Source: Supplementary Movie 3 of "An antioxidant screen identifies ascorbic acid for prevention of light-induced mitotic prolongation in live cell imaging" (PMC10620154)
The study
The authors film dividing human cells by fluorescence microscopy, ask whether the excitation light itself affects mitosis, and test whether antioxidants added to the medium make any difference.

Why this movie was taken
It is part of the antioxidant tests. RPE1 cells (non-transformed human diploid line) stably express H2B-mNeonGreen (green, chromosomes) and γ-tubulin-mRuby2 (red, centrosomes). Four panels, left to right: low light; high light; high light + 1 mM Trolox; high light + 500 µM ascorbic acid. High light means more than 6 times the 488-nm laser power and 4 times the exposure of low light; 561-nm settings are the same. Antioxidants were added 3 h before imaging. Spinning disk confocal, 40×, z-stacks of 21 planes 1 µm apart, probably shown as maximum projections, every 3 min. The printed clock runs from -39 to 27 min, with 0 set at nuclear envelope breakdown. Brightness and contrast may differ between panels, so intensities should not be compared. No scale bar is visible in the frames supplied. Printed text labels mark some events.

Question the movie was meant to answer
How do chromosome and centrosome behaviour, and their timing, compare among the four conditions?

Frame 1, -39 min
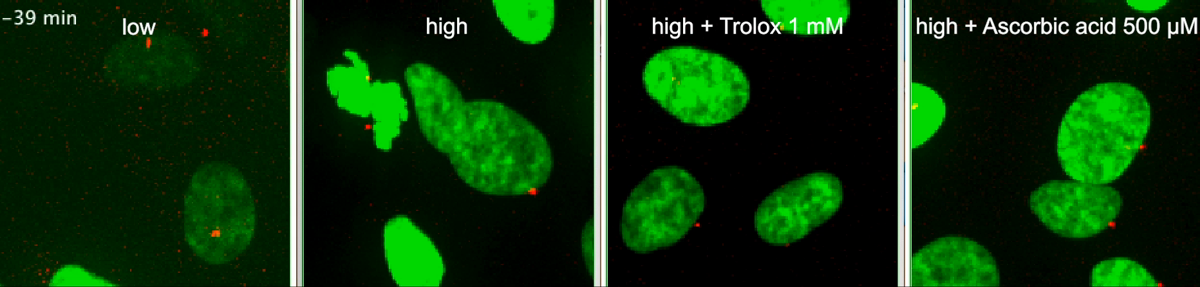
Dividing RPE1 cells must coordinate two cycles, chromosome condensation and centrosome separation. H2B-mNeonGreen reports chromatin and its compaction; γ-tubulin-mRuby2 marks the pericentriolar material that nucleates microtubules. A centrosome duplicated in S phase normally splits around mitotic entry, when motors such as Eg5 drive the two apart. After nuclear envelope breakdown their microtubules capture kinetochores, and the spindle checkpoint delays anaphase until the chromosomes are attached. Intense blue light can generate reactive oxygen species through the fluorophore or endogenous flavins, potentially disturbing these steps. Trolox and ascorbic acid scavenge such species, so rescue by them would implicate oxidation.

At -39 min most cells, including those that will define time zero, are still before breakdown: nearly all their nuclei are smooth ovals with mottled, uncondensed chromatin. Centrosomes are still together or only just parted. Low light and high light each show one compact γ-tubulin focus at or over the nucleus, whereas the upper Trolox nucleus has two faint foci almost touching, and the larger ascorbic acid nucleus has a bright focus at its edge with a fainter one close by. One high-light cell is already mitotic. Its chromosomes form a compact, ragged mass with projecting arms, flanked on opposite sides by two γ-tubulin foci, which suggests a bipolar spindle in prometaphase with incomplete alignment. It entered mitosis before the clocked cell, and one frame cannot show whether light has delayed it.

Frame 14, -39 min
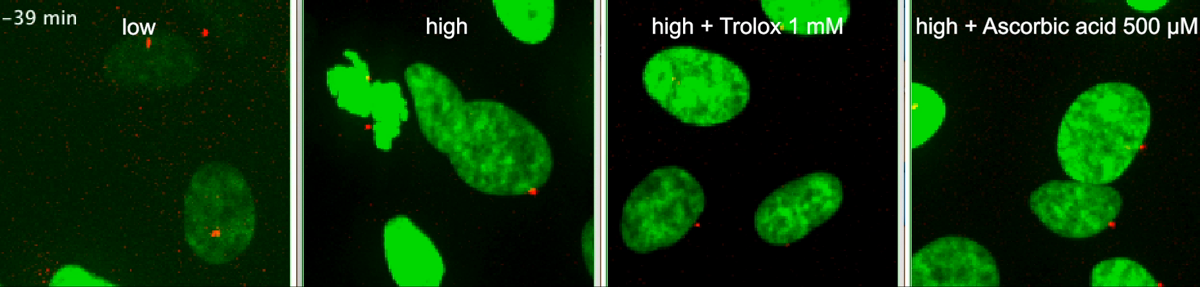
No biological time passes here: the clock stays at -39 min, and chromatin and γ-tubulin foci are identical throughout, so this is one held time point. The stillness therefore does not show arrest in the mitotic high-light cell, or stalled centrosome separation in the interphase-like cells.

One nucleus is an exception to the smooth ovals. Beside the mitotic high-light cell, H2B outlines a long, waisted shape with a γ-tubulin focus at its far end, which could be one lobed nucleus or two nuclei overlapping in projection. In the low-light cell, the γ-tubulin focus over the nucleus is slightly notched, which would fit two duplicated centrosomes still lying side by side, but it is too few pixels across to be sure.

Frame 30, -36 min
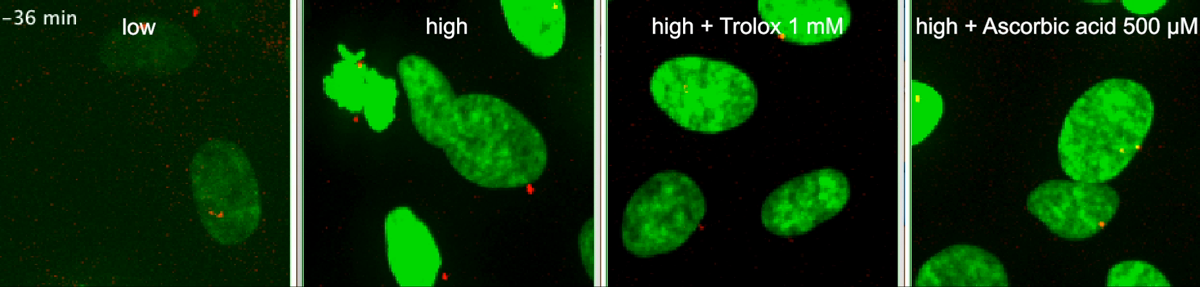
Centrosomes are starting to part well before chromosomes condense. In the low-light cell, the notched γ-tubulin focus now resolves into two adjacent spots, supporting the earlier guess of a side-by-side duplicated pair. In the ascorbic acid panel, the larger nucleus's second focus, faint at -39 min, is now as clear as the first, but their spacing has barely grown, so this pair had already split when the movie began and one centrosome has mainly come into better view. In other work, this early splitting follows Nek2-driven loss of the linker between centrosomes, with Eg5 later pushing them further apart; neither is tested here. The chromatin remains mottled, so these nuclei look like late G2 rather than clear prophase.

In the mitotic high-light cell, the chromosome mass has drawn together and its long lower extension has shortened, probably through congression, while γ-tubulin foci stay on opposite sides. Arms still project near one pole, so alignment remains incomplete and anaphase has not begun.

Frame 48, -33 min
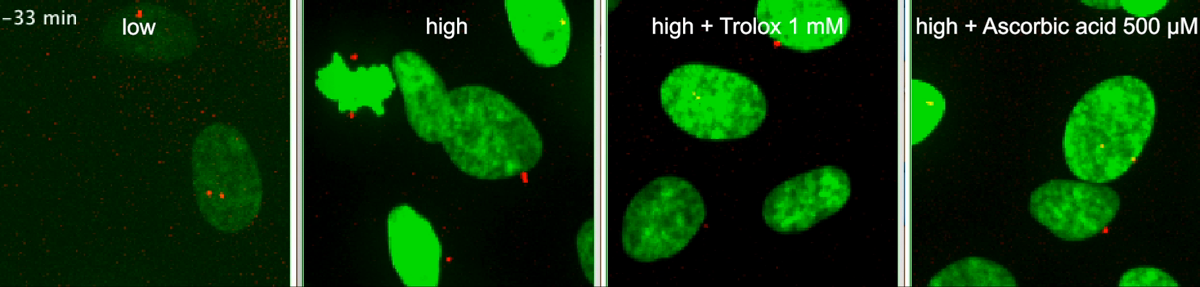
The high-light mitotic cell is completing congression: its chromosomes now form a ragged band across the line between two γ-tubulin foci, both clear of the chromatin. This strengthens the earlier reading of a bipolar spindle. Balanced kinetochore pulling, with chromokinesins pushing on the arms, probably gathers chromosomes at the equator. Projections still stick out and the sister chromatids have not parted, so the cell is in late prometaphase or early metaphase. Under this light, the spindle can still align most chromosomes.

In the ascorbic acid cell, the γ-tubulin foci have roughly doubled their spacing across the nucleus in 3 min, making true centrosome separation more likely than a turning pair, probably driven by motors such as Eg5 or dynein at the nuclear envelope. The low-light pair is now cleanly resolved but still close. The upper Trolox nucleus also carries a close pair, which has turned without clearly spreading. Chromatin in all three remains mottled, and one interval cannot rank the treatments.

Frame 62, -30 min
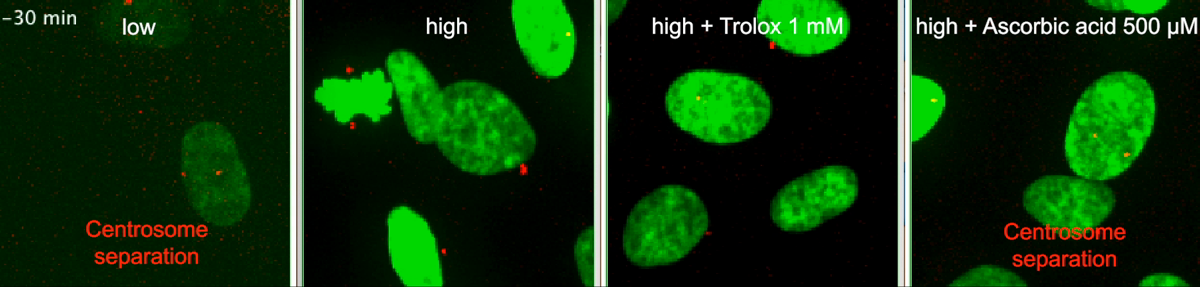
The low-light cell is now moving its centrosomes apart quickly: the γ-tubulin foci have more than doubled their spacing in 3 min, with one at the nuclear edge and the other still over the nucleus. A jump this fast suggests that the pair is no longer tethered and motors are driving it apart, probably Eg5 sliding antiparallel microtubules, with dynein on the nuclear envelope helping. In the ascorbic acid cell, separation came earlier, and its foci have now spread only slightly. The authors label centrosome separation in both cells, 30 min before envelope breakdown, while their chromatin is still mottled. Separation therefore precedes obvious condensation here. The Trolox pair remains tight and barely resolved, and neither that panel nor high light alone carries the label yet.

The mitotic high-light cell has drawn in the arm that projected beside one pole, tightening its plate between poles at nearly unchanged spacing. Congression is continuing, but sister chromatids have not parted, so the cell has not entered anaphase.

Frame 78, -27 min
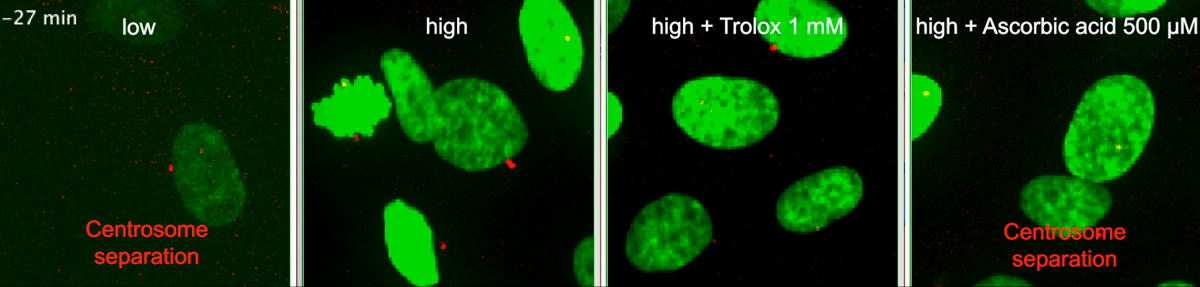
The mitotic high-light cell has not entered anaphase: its spindle is probably starting to tilt. Its chromosome plate has broadened from a band into a rounder mass that now reaches both γ-tubulin foci, one of which overlaps the chromatin edge, while pole spacing is almost unchanged. No gap between sister masses is visible, and a disc-shaped plate seen less edge-on would broaden in just this way. Slipping alignment could look similar, and saturated H2B signal could hide a narrow gap, so early movement of chromatids toward the poles is less likely but not excluded.

Centrosome separation is not a steady outward slide. In the low-light cell, the pair has kept its spacing but turned relative to the nucleus, with one focus now just beyond the nuclear edge, so the rapid spreading has paused. In the ascorbic acid nucleus, the pair keeps parting: one focus stays clear, while the other has dimmed and moved close to the opposite nuclear edge, about a quarter further away than 3 min earlier. The dimming probably reflects depth or bright chromatin rather than loss of a centrosome. Both nuclei remain mottled, without obvious prophase condensation.

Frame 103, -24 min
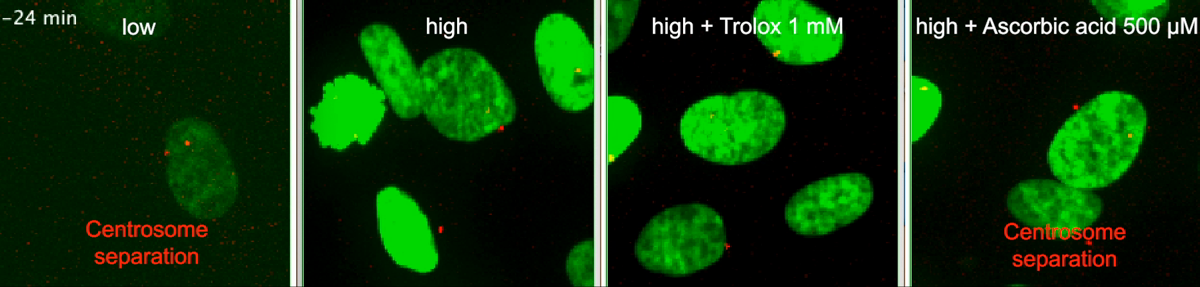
In the ascorbic acid cell, centrosome separation continues. γ-tubulin again clearly marks two foci, one just outside the nuclear edge and the other over the nucleus, at their widest spacing so far, nearly spanning the nucleus. The low-light pair has instead moved about a third closer, so spacing fluctuates before the poles settle, probably because nuclear-envelope dynein and cortical pulling vary against Eg5 sliding. The Trolox pair has spread modestly, though its second focus is faint. In the large high-light nucleus, two close foci now resolve, perhaps the start of separation. Chromatin in all four remains mottled. The three high-light panels here already show their next 3-min image, so they run slightly ahead of the low-light clock.

The mitotic high-light cell shows no sister separation. Its chromosomes form one rounded, scalloped mass, and both γ-tubulin foci now lie over it, near opposite edges, with their spacing moderately reduced. The spindle has probably tilted, showing its plate more face-on, although lost alignment could look similar.

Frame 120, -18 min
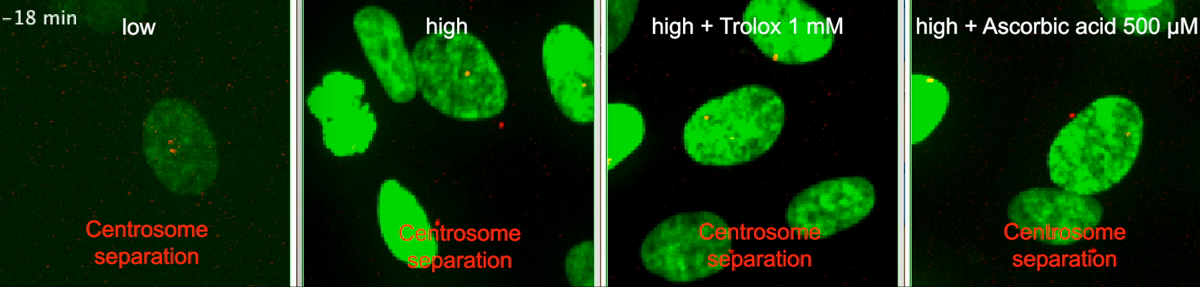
The large high-light nucleus now separates its centrosomes abruptly: spacing between the γ-tubulin foci nearly triples, with one over the nuclear middle and the other beyond its edge. This supports the earlier suspicion that the close pair was starting to part, probably through loss of the linker followed by motor-driven sliding. In the central Trolox nucleus the pair spreads more modestly. The authors now label separation in both panels, 12 min nearer envelope breakdown than in low light or ascorbic acid. With one clocked cell per condition, this could reflect light, antioxidant differences or normal variation.

The low-light foci have instead drawn back together, through real re-approach or depth alignment, so separation is not irreversible at this stage. The ascorbic acid pair holds its wide spacing. All four nuclei remain intact and mottled.

In the mitotic high-light cell, the chromosome mass has become irregular and deeply notched. Early anaphase seen obliquely or a tilted, uneven plate could explain this; two clear sister sets are not resolved.

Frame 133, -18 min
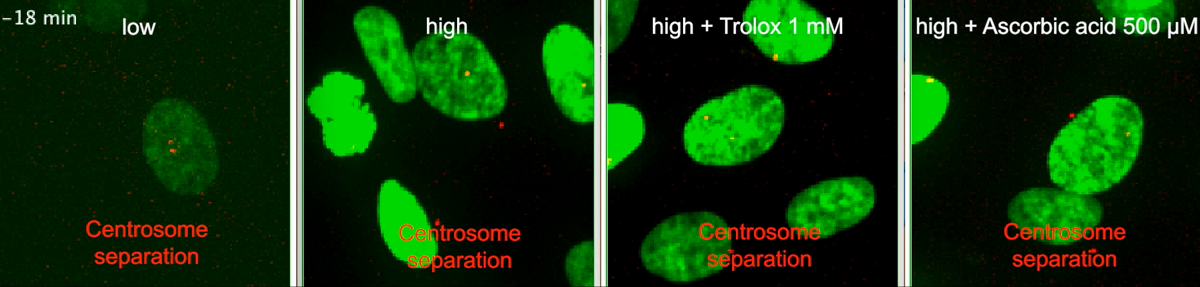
The cells do not advance here: the clock holds at -18 min, and chromatin and γ-tubulin foci keep the same positions in all four panels. The stillness therefore says nothing about stalled centrosomes, or about arrest in the high-light cell that is already mitotic.

The held time point does refine one reading. In the low-light nucleus, γ-tubulin still marks two distinct foci lying close together, so "drawn back together" should mean a shorter projected spacing, not a rejoined pair. The duplicated centrosomes probably remain unlinked and free to spread again, although one could also lie above the other in depth. All four labelled cells thus share a stage with separated centrosomes and mottled chromatin inside an intact nuclear outline, but their spacing differs widely, so the authors' label marks the onset of separation rather than a finished spindle axis.

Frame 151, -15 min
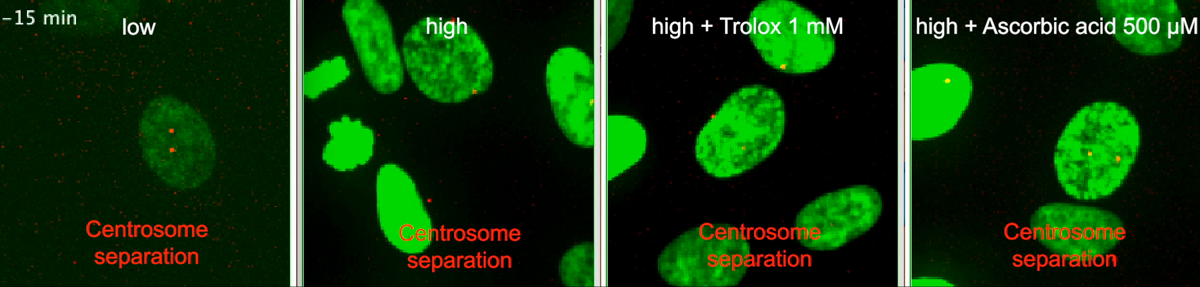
The high-light cell that was already mitotic has entered anaphase: its notched chromosome mass is now two separate masses. Separase has presumably cut cohesin, releasing the sisters to opposite poles. The lower mass keeps short fingers pointing toward its sister, as expected when kinetochores lead and arms trail. The upper mass then narrows to a bar, through compaction or turning. So the -18 min shape was probably early anaphase seen obliquely, and this light did not permanently block the checkpoint. The cell spent at least about 20 min in mitosis before its sisters parted, but its entry was not seen.

In the low-light cell, the centrosomes have roughly doubled their spacing again, confirming that the earlier closeness was not a rejoined pair. The large high-light nucleus first carries its pair to nearly opposite edges, and the Trolox pair also reaches its widest spacing. The ascorbic acid pair, in contrast, halves its spacing and ends over the nucleus, through real approach or tilt in depth; this panel, like the other two high-light panels, has just stepped to its -12 min image. H2B looks more granular in the high-light and ascorbic acid nuclei, possibly early prophase condensation, although their outlines remain intact.

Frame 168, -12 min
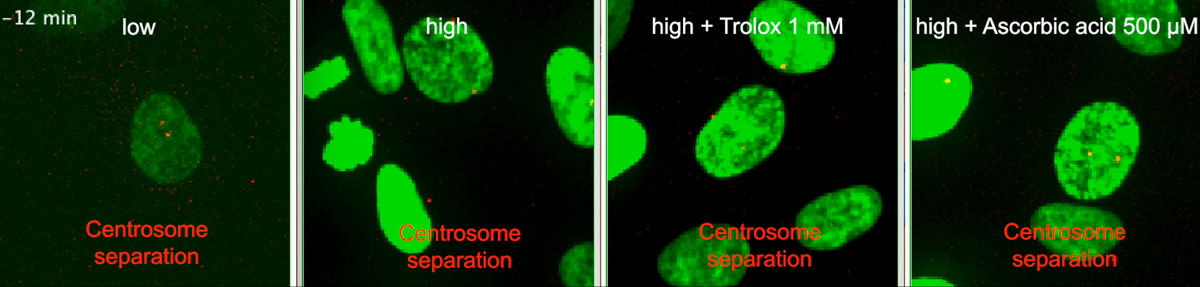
The low-light cell is still repositioning its centrosomes rather than setting a spindle axis. The γ-tubulin foci have lost about a quarter of their projected spacing and their line has turned. With 12 min left before envelope breakdown, the poles are unlinked but not held apart, probably because outward Eg5 sliding is not yet strong enough to overcome inward and sideways pulls. The upper focus is dimmer and more ragged, so tilting in depth could account for some of the shortening. In other human cells, separation before breakdown is reversible: when Eg5 was inhibited, microtubule- and actin-dependent forces pushed parted centrosomes back toward the middle of the nucleus (PMC7262599). Poles that are close at breakdown need not mean failure.

The low-light nucleus has also shifted and become more egg-shaped, tapering toward the end nearer the pair. Microtubule motors or early cell rounding may be deforming it. Its H2B outline stays continuous, with only slight coarsening.

The other three panels hold the -12 min images they reached just before the clock ticked over, so all four now show the same time and their stillness is not a pause in anaphase or in centrosome movement.

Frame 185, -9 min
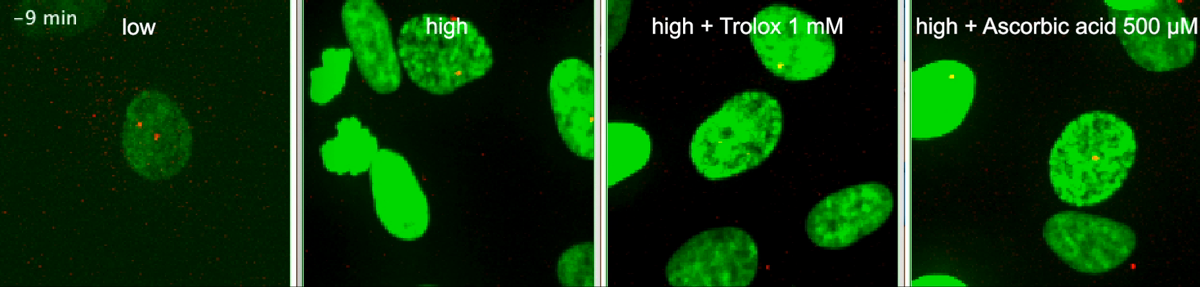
Chromosome condensation is now under way in the large high-light nucleus and in the ascorbic acid nucleus. In both, H2B has sharpened into separate bright clumps with dark gaps inside an unbroken outline, which fits prophase, when CDK1 activity rises and condensin II compacts chromatin inside the envelope. The Trolox nucleus is coarser too, but a round chromatin-free hole, probably a nucleolus, suggests an earlier stage. The low-light nucleus shows little comparable change, though its dim signal could hide it.

Centrosome positions do not follow condensation. The low-light pair has spread again by about half, though both foci still lie over the nucleus. The ascorbic acid nucleus shows only one slightly elongated focus, from close approach or stacking in depth. The Trolox pair has drawn closer, as two faint foci over the chromatin. In high light, one centrosome sits at the nuclear edge and the other over the nucleus, still widely separated.

In the high-light anaphase cell, the sister masses stay apart with little further separation. The lower one is broader and lobed, perhaps turned face-on; neither has yet become a smooth nucleus.

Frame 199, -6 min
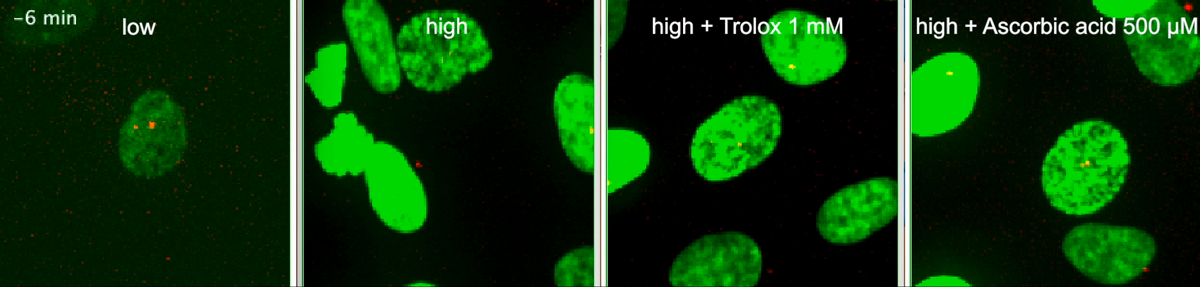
Chromosome condensation is advancing in three of the four clocked nuclei while their envelopes still appear intact. In the ascorbic acid and high-light nuclei, H2B-rich clumps are sharper, with more dark gaps between them and a slightly scalloped rim. This fits later prophase, with condensin compacting chromosomes, many probably still held against the envelope. The Trolox nucleus has become coarser and its round, chromatin-free hole is less distinct, so it may be catching up, perhaps with its nucleolus starting to disassemble. The low-light nucleus is slightly more textured, but too dim to stage.

Centrosomes are gathering near the middle of the nucleus. The high-light pair, which spanned more than half the nucleus 3 min earlier, now shows two dim foci close together, about a fifth as far apart. The ascorbic acid focus resolves into two almost touching spots, so the pair was close or stacked rather than missing one. The low-light pair has shortened its projected spacing by about a fifth and turned, and the Trolox pair holds a middling distance, one focus faint. In RPE-1 cells, nuclear-envelope dynein places centrosomes on the shortest nuclear axis before breakdown (PMC10791920); in a flat nucleus that axis could run through depth, making the poles overlap here.

The high-light anaphase sister masses remain compact and little further apart, with no visible decondensation.

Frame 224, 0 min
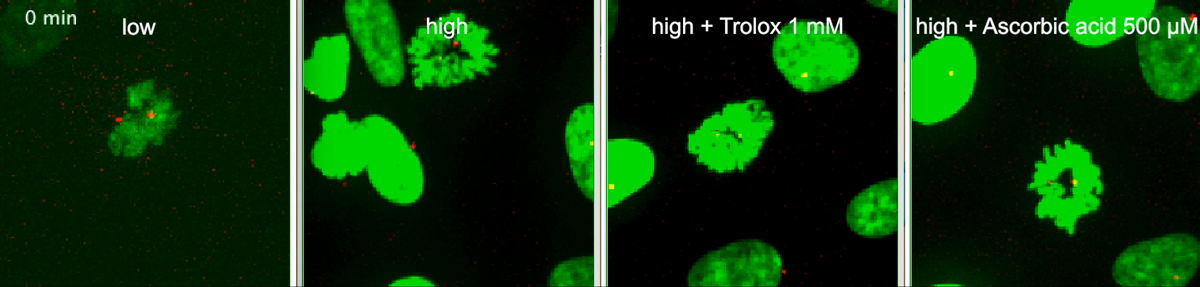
All four clocked cells have broken down their nuclear envelopes and begun prometaphase. By -3 min, H2B shows chromosome arms separated by deep clefts, radiating around the centrosomes in the ascorbic acid cell, and the low-light nucleus is indented beside its poles, probably where dynein and microtubules press on or pull the envelope. At 0 min the smooth nuclear outlines are gone and arms project freely. The high-light and ascorbic acid cells form rings around a chromatin-poor centre, and Trolox has a smaller clearing. In HeLa cells, such rosettes form when both centrosomes lie on the same side of the nucleus at breakdown, as kinetochores attach laterally to the nascent spindle (PMC5832872). That fits here: the three cells with close poles show a clearing around or between them, and the low-light cell, with wider poles, has no comparable ring.

The ascorbic acid centrosomes, almost touching at -3 min, jump to opposite sides of the clearing, so their earlier closeness did not prevent separation. The low-light and high-light pairs also widen, while the Trolox foci flank the clearing at nearly unchanged spacing. The dim low-light nucleus has clearly condensed too. Because zero is set at breakdown, this synchrony says nothing about treatment timing.

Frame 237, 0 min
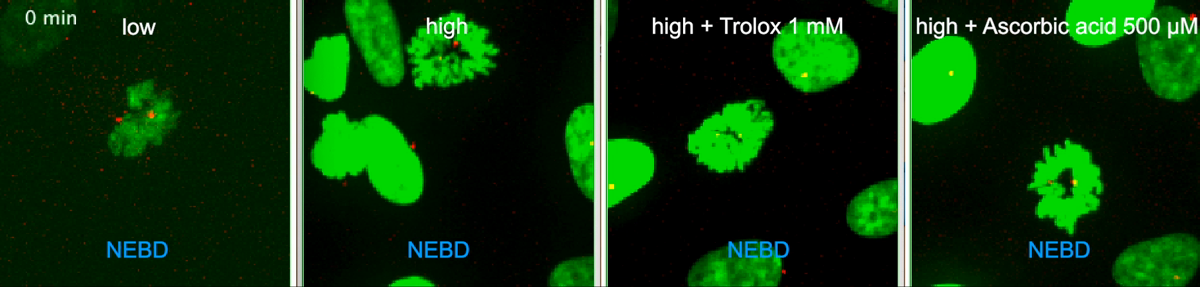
The cells do not advance here: the clock stays at 0 min, and chromosomes and γ-tubulin foci are unchanged in all four panels, so the stillness is not a prometaphase pause. The authors now label all four clocked cells "NEBD", supporting the earlier reading of envelope breakdown. No envelope marker is present, so breakdown is inferred from chromatin losing its smooth boundary, to within about one 3-min interval.

The held time point shows that spindles are starting from different geometries. In the low-light cell, the poles have the widest projected spacing, one at the chromosome edge and the other over the chromatin. In the other three, both poles still lie close together inside the chromosome mass, so they probably must finish separating as microtubules capture kinetochores. Tilt in depth could exaggerate this difference, and one cell per condition cannot tie it to light or antioxidants.

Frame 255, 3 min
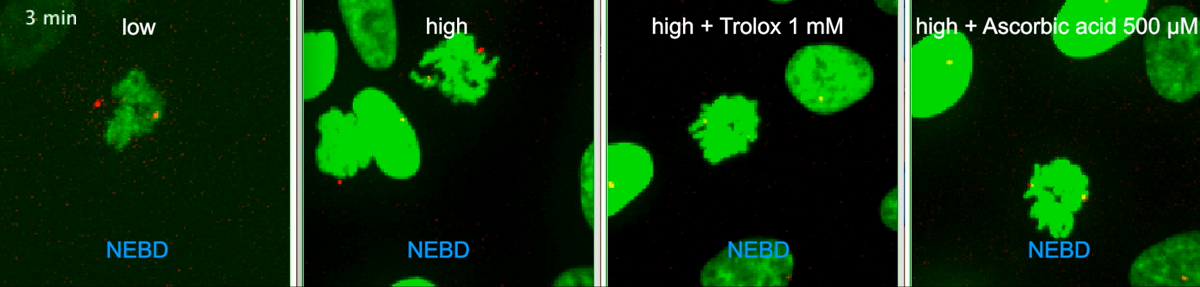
All four clocked cells are turning the envelope-breakdown state into a bipolar spindle, so close poles at breakdown were only delayed in separating. In low light the γ-tubulin foci have nearly doubled their projected spacing and now flank a narrower chromosome band. In ascorbic acid the spacing has more than doubled, carrying the poles to opposite edges of the chromosomes. The high-light and Trolox panels have each gained one image for 3 min and one for 6 min, so they stand one step ahead: the high-light poles have nearly tripled their spacing and the Trolox poles almost doubled it, with one focus dim against bright chromatin. With the envelope gone, Eg5 probably slides antiparallel microtubules apart, as kinetochore capture begins drawing chromosomes inward.

The chromosome rings are closing: the central clearing has shrunk to a small gap in Trolox and shrunk in ascorbic acid. In high light, chromosomes remain looped around one pole even at the later step, so congression there is incomplete; kinetochores on these may still lack bipolar attachment. No cell has a tight plate yet.

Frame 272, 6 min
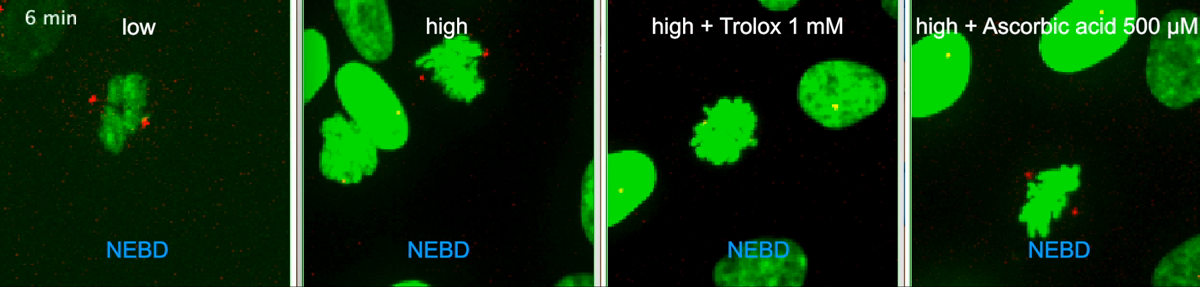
The clocked cells are now congressing their chromosomes between poles that have nearly finished separating, so the main movement passes from centrosomes to chromosomes. In ascorbic acid, the chromosome ring has become a ragged band lying across the line between two γ-tubulin foci, both now clear of chromatin. Kinetochores have probably gained bipolar attachments, though a tilting ring could contribute. In high light, now at its 9 min image, the chromosomes looped around one pole have moved toward the main mass, leaving that pole exposed. CENP-E and chromokinesins probably drive such movement, and it argues against lasting trapping at that pole. The low-light poles hold their spacing on opposite sides of a narrow band that still has a central gap.

In Trolox, also at 9 min, the central clearing is gone and the two γ-tubulin foci, one dim, lie at opposite edges of a broad rounded mass. A tilted plate or incomplete congression would fit. No clocked cell shows sister separation, and the high-light and Trolox cells are one 3-min step ahead of the other two here.

The lower daughter of the earlier high-light division now shows dark gaps in its H2B, with one γ-tubulin focus at its rim. It is probably loosening its chromosomes and rebuilding a nucleus.

